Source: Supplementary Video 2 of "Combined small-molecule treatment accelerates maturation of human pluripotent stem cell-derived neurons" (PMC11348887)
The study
The authors screen small molecules on neurons derived from human pluripotent stem cells and test whether a four-compound cocktail, GENtoniK (GSK2879552, EPZ-5676, NMDA and Bay K 8644), changes how these cells mature, in flat cultures and in organoids.

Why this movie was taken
It is the treated half of a pair; a separate movie shows an organoid given only the solvent DMSO. An intact human forebrain (cortical) organoid, treated from day 15 to day 50 and imaged at about day 60, was loaded with the calcium dye Fluo-4 AM (shown in grey, brighter when calcium rises). No stimulation is described for this recording. Single panel, confocal, 20x objective. The methods give one frame every 5 s for 20 min (240 frames); this file has 200 frames, so its exact time span is unsure. No clock or scale bar is visible in the first and last frames. Black margins at the edges carry no image; they may come from alignment of the frames, which is not stated.

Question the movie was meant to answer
What does spontaneous calcium activity look like in cells of a treated organoid?

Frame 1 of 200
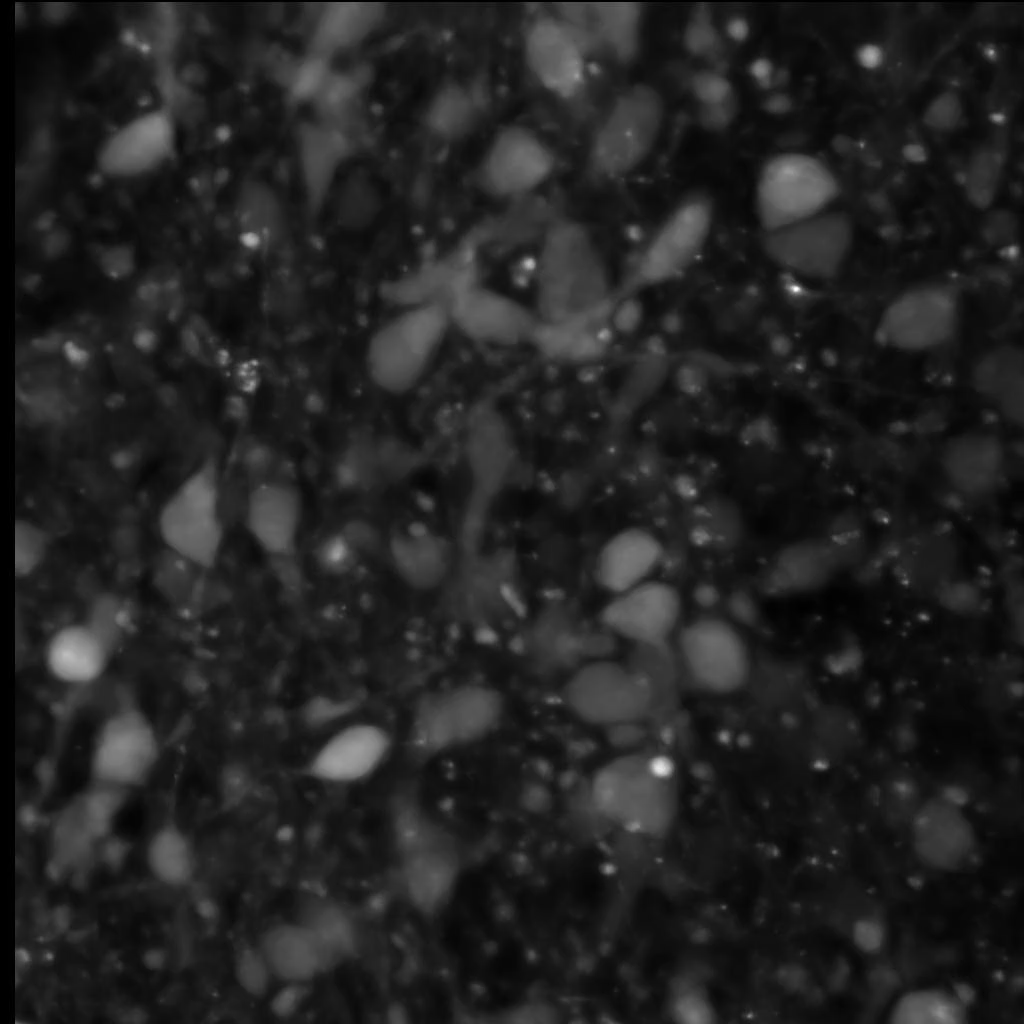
The cells here are probably mostly young cortical neurons in an intact human forebrain organoid, packed among neurites and perhaps some progenitors; Fluo-4 does not mark cell type. Several somata are teardrop- or spindle-shaped and taper into a process, as expected of neurons growing dendrites or still migrating. Cellular esterases trap the dye, which brightens as cytosolic calcium rises. Neurons normally pump calcium out or into the ER, keeping it low until depolarisation opens voltage-gated channels, glutamate opens NMDA receptors, or the ER releases its stores.

GENtoniK combines inhibitors of the chromatin regulators LSD1 and DOT1L with NMDA and an L-type channel agonist. Treatment ended about ten days ago, so the recording asks whether a lasting change in maturation supports spontaneous activity, rather than showing the drugs' acute action. At roughly 5 s per frame, it can follow slow or sustained calcium rises but not individual spikes.

Most somata now carry a dim to moderate signal, a few are brighter, and two touching cells differ clearly. One frame cannot separate active cells from those with more dye, higher resting calcium or poor health. The small bright puncta are probably trapped dye, debris or cross-cut processes. Changes within each cell will be the evidence of activity.

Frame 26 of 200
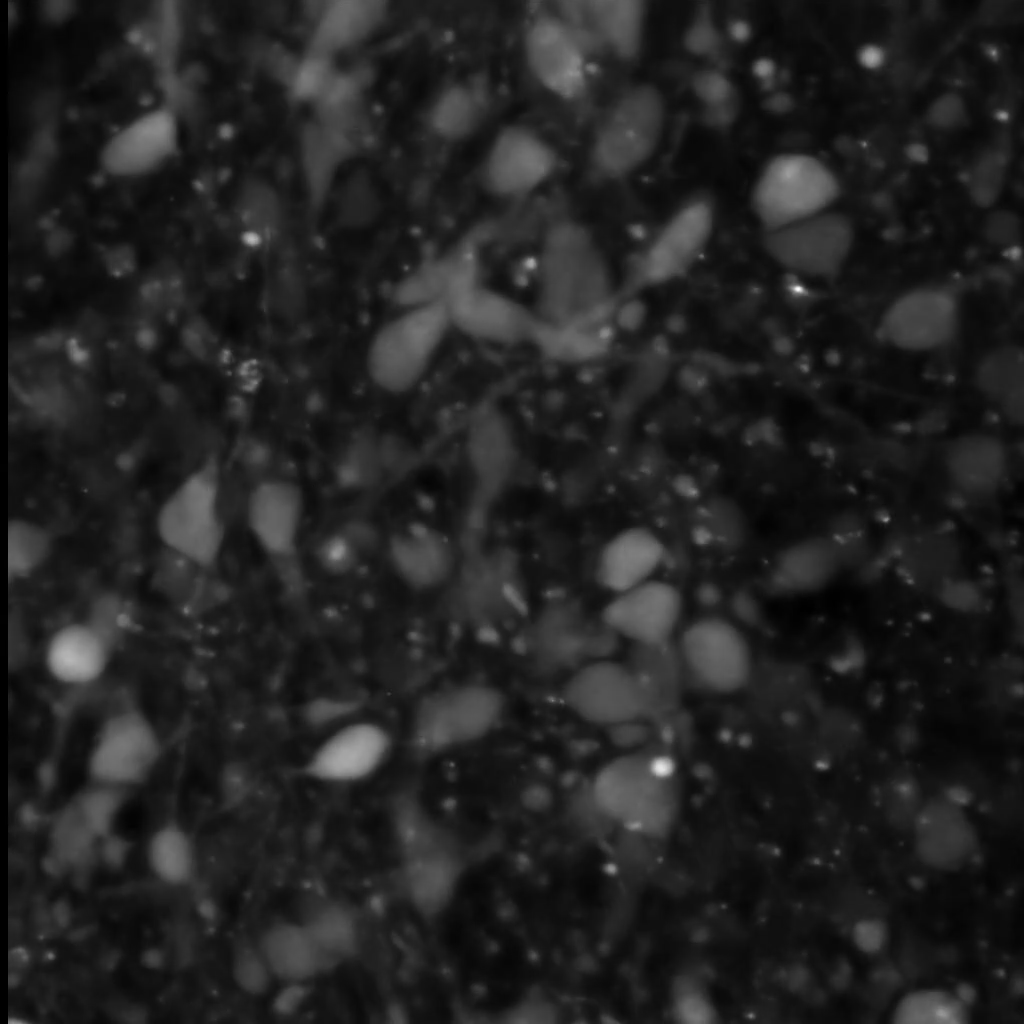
Several neurons are already producing calcium transients in this interval, about two minutes if frames are 5 s apart. The soma just below the compact round cell brightens by roughly a fifth at frame 15 and by more at 19–20, recovering each time within a few frames. The cell touching it from below flashes about 30% brighter at frame 19 alone and is nearly back one frame later. A faint soma beside the central stack rises briefly at 15. The round and lemon-shaped cells and the tissue between stay steady, so illumination or focus shifts are unlikely causes.

The spindle-shaped cell rises at 18–19, and a long thin process in line with its tapered end brightens with it for several soma lengths past the central cluster. Soma and process rising together fit a spike burst invading a neurite and opening voltage-gated calcium channels along it, as back-propagating spikes do in human cortical dendrites (PMC12929537); a calcium wave from ER stores could look the same at this frame rate.

Three cells peak within frames 18–20, but so few events cannot separate a shared drive from chance. Most somata stay near rest. The bright round and lemon-shaped cells keep their level, which more likely reflects dye loading, cell volume or stable resting calcium.

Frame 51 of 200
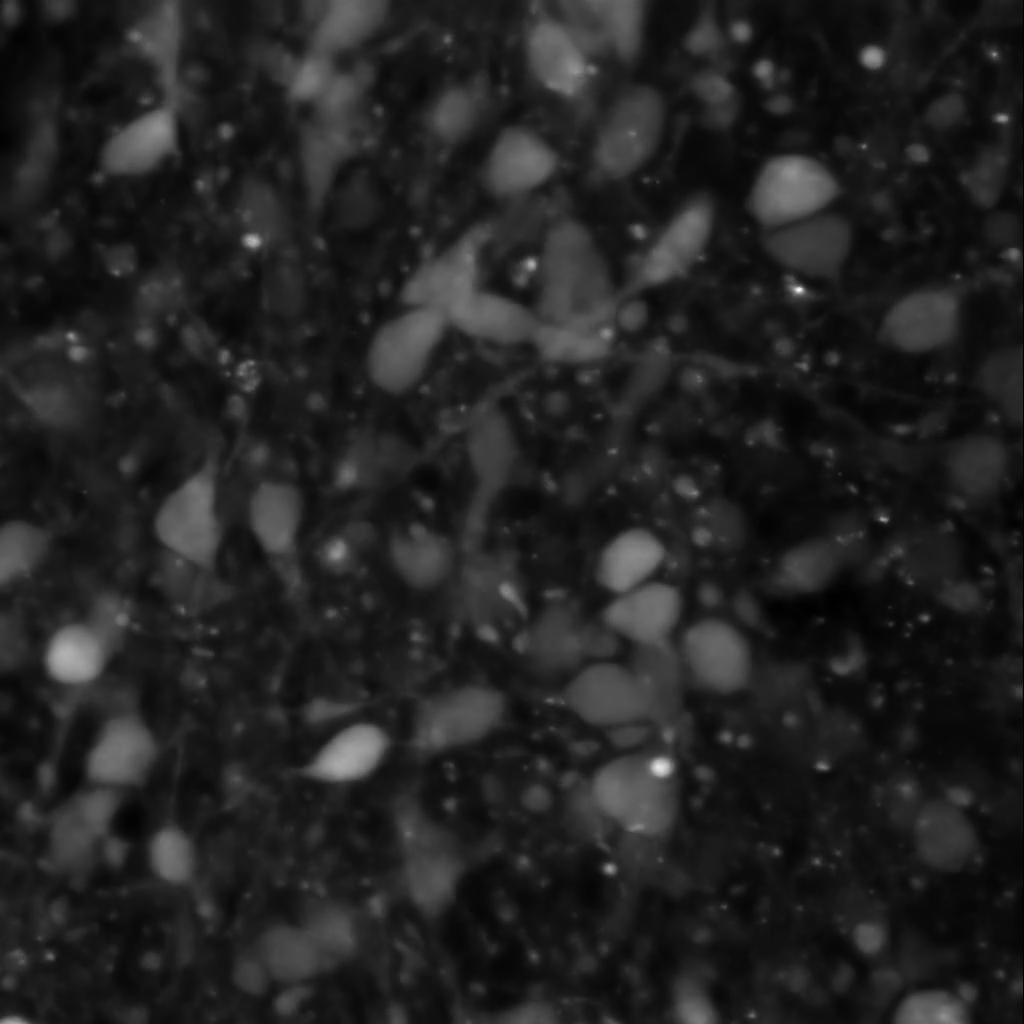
The soma just below the compact round cell fires again and more strongly. It brightens by about a fifth near frames 29–30, partly recovers, then jumps by more than a third within one frame at 38, stays high to 40 and fades to baseline by about frame 50. Its brighter neighbour holds steady, so focus or illumination is an unlikely cause. If frames are 5 s apart, the two rises are about 40 s apart, and the second climbs within 5 s and clears over tens of seconds.

That shape, a fast rise and slower decay, fits a spike burst opening voltage-gated calcium channels, perhaps with NMDA receptor entry, before pumps and ER uptake cleared the load. Release from ER stores, or activity in a progenitor or glial cell, could look the same at this sampling rate.

The spindle-shaped cell has a small rise near frame 34 and a clearer one, nearly a fifth, at 39–40, and its long process brightens with it again. This second joint rise makes it more likely that the process belongs to that cell. The two distant somata peak within a frame or two of each other, which could mean a shared input or chance. Most other somata stay near baseline, so no network-wide event is in view.

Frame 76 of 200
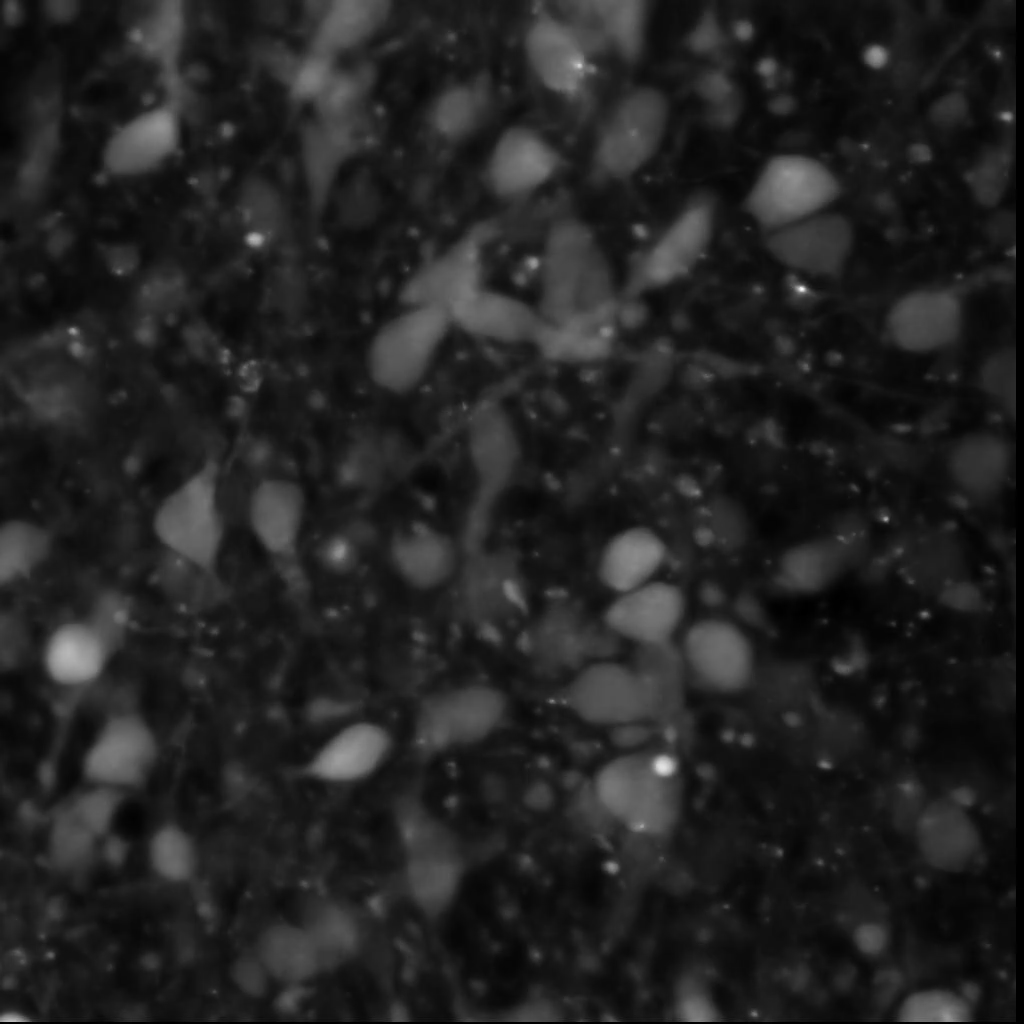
More cells now take part, each briefly. The upper soma of the central stack brightens by about a third at frame 54 and is largely back by 58, while the soma directly beneath it does not change. The small oval soma far across the field, near the active pair, rises by about a quarter at 55 and fades over the next few frames. These two peak within about 5 s of each other if frames are 5 s apart, but two cells are too few to call this a shared network burst.

The soma below the compact round cell then gives a small rise at 58 and a larger one at 62–64, recovering by about 66, while the round and lemon-shaped cells hold steady. Recovery each time suggests that pumps and ER uptake still clear calcium well, and argues against a dying cell filling with calcium. Intermittent spike bursts, from synaptic input or the cell's own excitability, are probable; repeated ER release could look similar.

At 60–62 the middle stretch of the long process below the central cluster brightens by itself, with little change in the spindle-shaped soma. Local synaptic entry or store release in the neurite could do this, as could activity in another process running alongside. Whether the treatment promotes any of this activity needs the DMSO comparison.

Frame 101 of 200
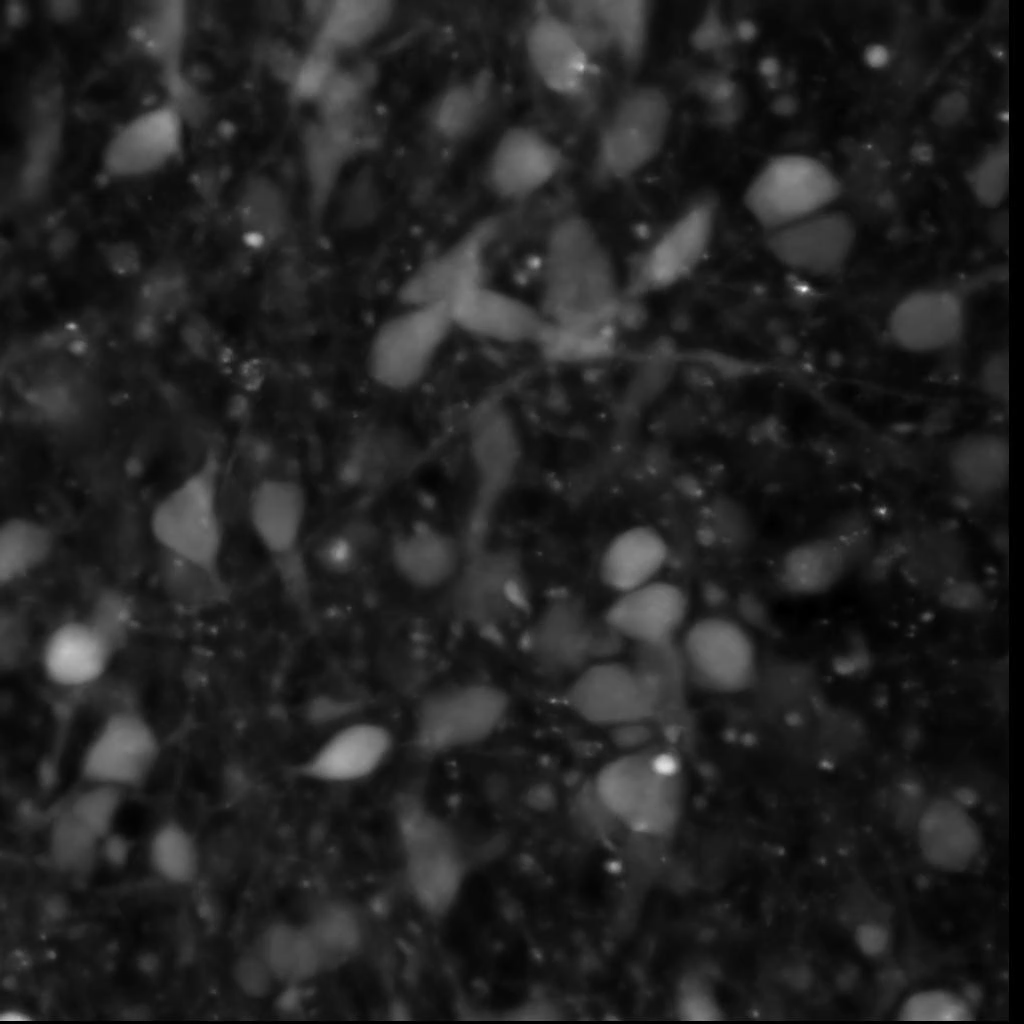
The spindle-shaped neuron produces its strongest transient so far: slightly raised from frame 91, it climbs by about a quarter at 95–97 and is mostly recovered by 101. Its long process brightens along several soma lengths at the same time and dims again with it, so calcium rises through soma and neurite together. If frames are 5 s apart the main rise lasts about 20–30 s. The touching pair beside it holds steady from 95 to 98, so a general change in focus or illumination is unlikely. A spike burst invading the neurite and opening voltage-gated channels is probable, with pumps and ER uptake then clearing the load; ER release remains possible. A slower trend also makes this process clearer over the recording so far, which probably is focal drift, but the brief brightening is not.

One or two frames later a soma within the central cluster rises slightly and a process leaving the cluster on the other side brightens at 98. That order would suit activity passing between contacting cells, though overlapping cells at this depth could mimic it.

The small soma above the cluster gives a brief rise at 87, and the lower, dimmer cell of the touching pair rises weakly over 87–91. The soma below the compact round cell stays quieter, with only a small rise at 99. Activity is still sparse and mostly cell by cell.

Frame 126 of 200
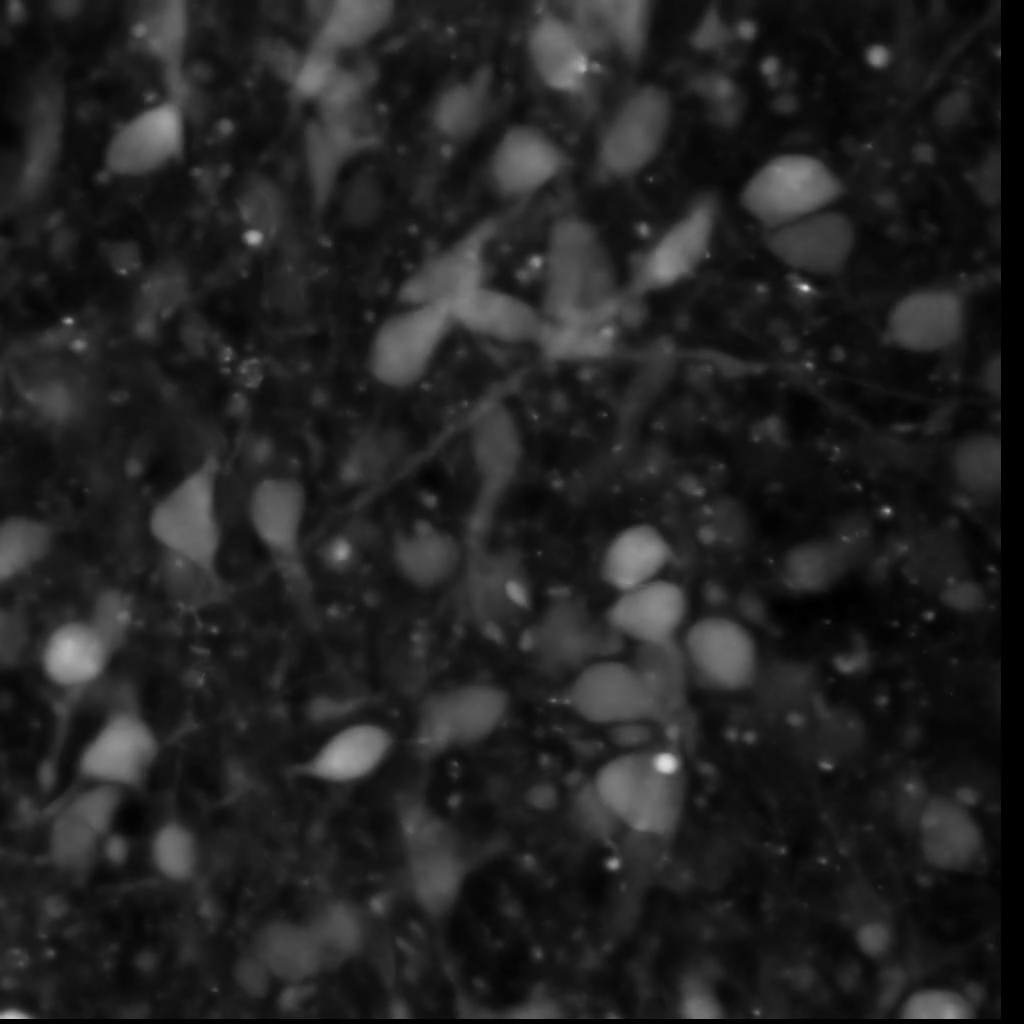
The soma below the compact round cell resumes its calcium transients after a quieter spell: it rises by about a quarter at frames 111–112, declines over the next several frames and rises again at 126. Within about half a minute of the first of these, if frames are 5 s apart, the small soma above the central cluster brightens slightly at 112, the lower cell of the touching pair rises by nearly a tenth from 113 to 119, and the upper soma of the central stack rises a little at 115. Their onsets and durations differ, so they look like loosely grouped activity or chance, not one synchronous burst. Pumps and ER uptake again return each cell toward rest.

One soma in the central cluster, with the start of the long process beside it, flickers at 103. At 126 the long process brightens along its length while the spindle-shaped soma rises only slightly. A rise that appears along the whole process within one frame, with no advancing tip, is calcium entering or being released in an existing neurite, not growth.

The blurred oval soma to the right of the central stack fades over the first several frames and stays dimmer. This could be the tail of a slow calcium transient, but tissue drift is at least as likely.

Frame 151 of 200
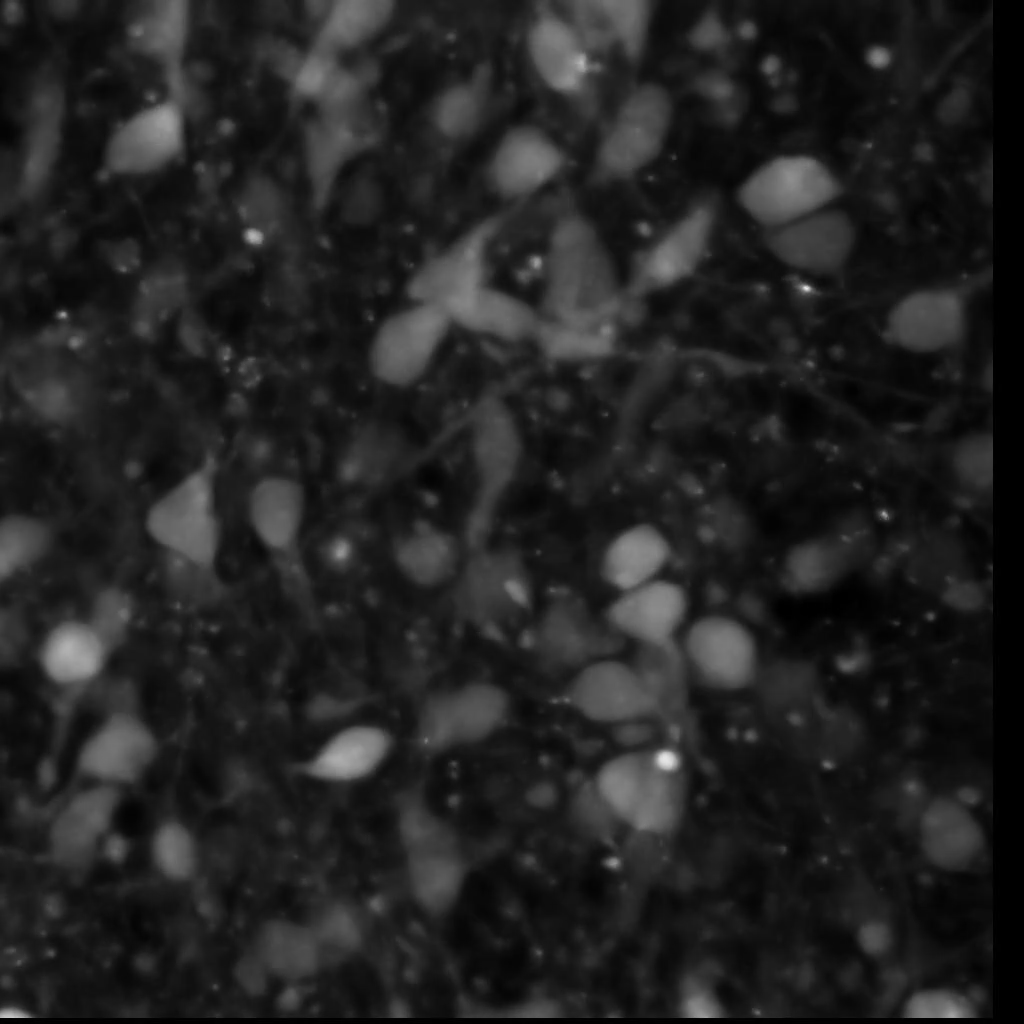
The soma below the compact round cell clears one calcium load and then takes on another. It starts the interval bright, is lower by frame 130 and near its low level at 134, flickers up from 138 to a peak near 146 and is back down by 149–151. The second peak is about as large as the first. The compact round cell beside it brightens slightly near 137 but not with these peaks, and the rest of the field is steady, so this is not a change in focus or illumination.

If frames are 5 s apart, the two peaks are about a minute and a half apart. The second builds in repeated small steps over about 40 s, where earlier ones rose within a frame or two; several short bursts adding up before clearance finishes would explain that. Synaptic drive and intrinsic excitability are both possible, and repeated ER release remains so.

No other soma clearly joins in, so activity is local. The long process below the central cluster returns to its usual level within two frames of its rise at 126, which fits clearance of calcium from a neurite and not retraction.

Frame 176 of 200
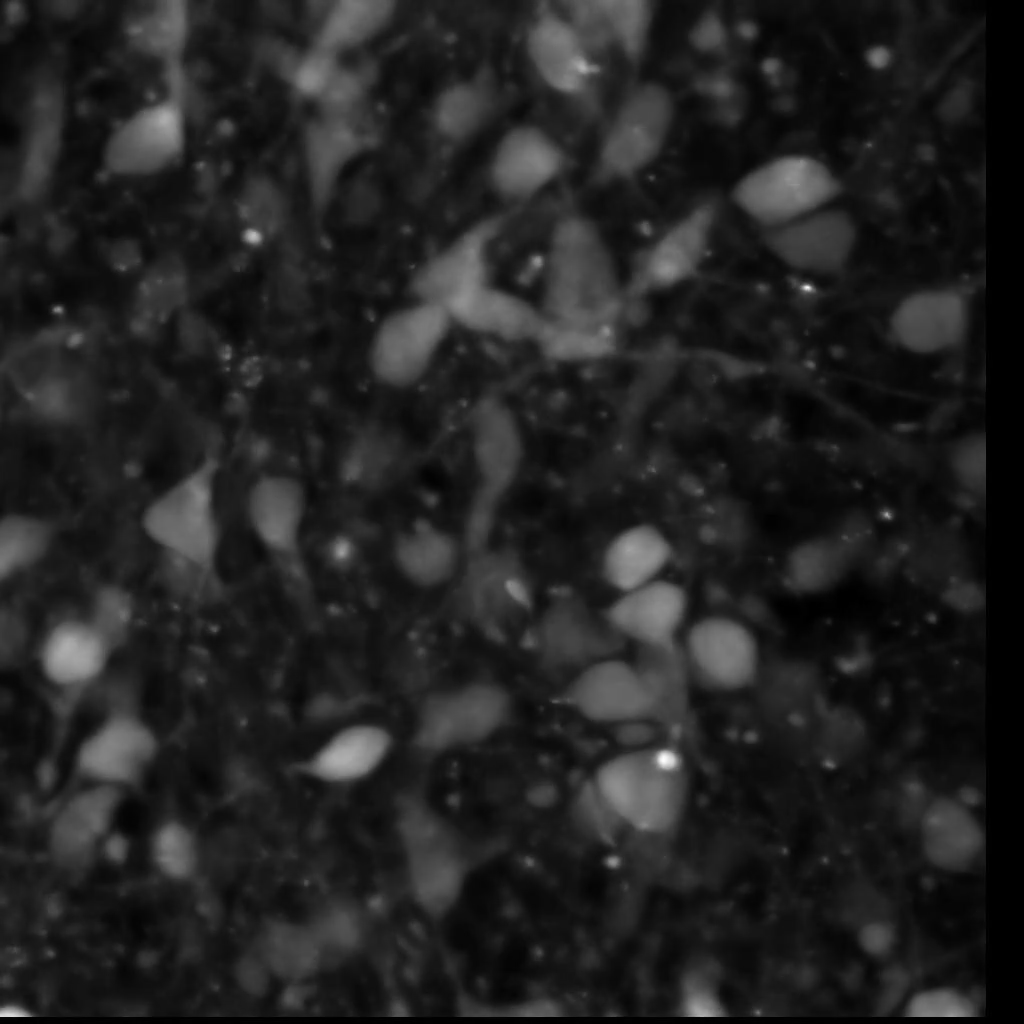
Three more transients occur in different cells within about 40 s, if frames are 5 s apart. The small soma above the central cluster starts to rise at frame 154, is nearly half again as bright at 155 and has mostly recovered by 158–160; the rounded soma beside it barely changes, so focus or illumination is an unlikely cause. It rises within about 10 s and largely clears over the next 15–25 s. A brief spike burst with voltage-gated calcium entry is probable if this is a neuron; ER release could look similar.

The upper cell of the touching pair then brightens more slowly, from about 157 to a peak of some 13% at 161, and recovers by 165, while its dimmer partner does not follow. The steady brightness of this cell until now was therefore not proof of silence or poor health. Its gradual rise and fall suit a longer train of spikes or slow store release. The second soma of the central stack, just below the one that fired early on, rises by about a sixth at 161–163.

These last two cells peak within a frame or two of each other but are well separated, and their shapes differ, so a common drive is only a guess. The soma below the compact round cell shows no more than brief flickers. After about 165 the field is comparatively quiet, and no network-wide burst appears.

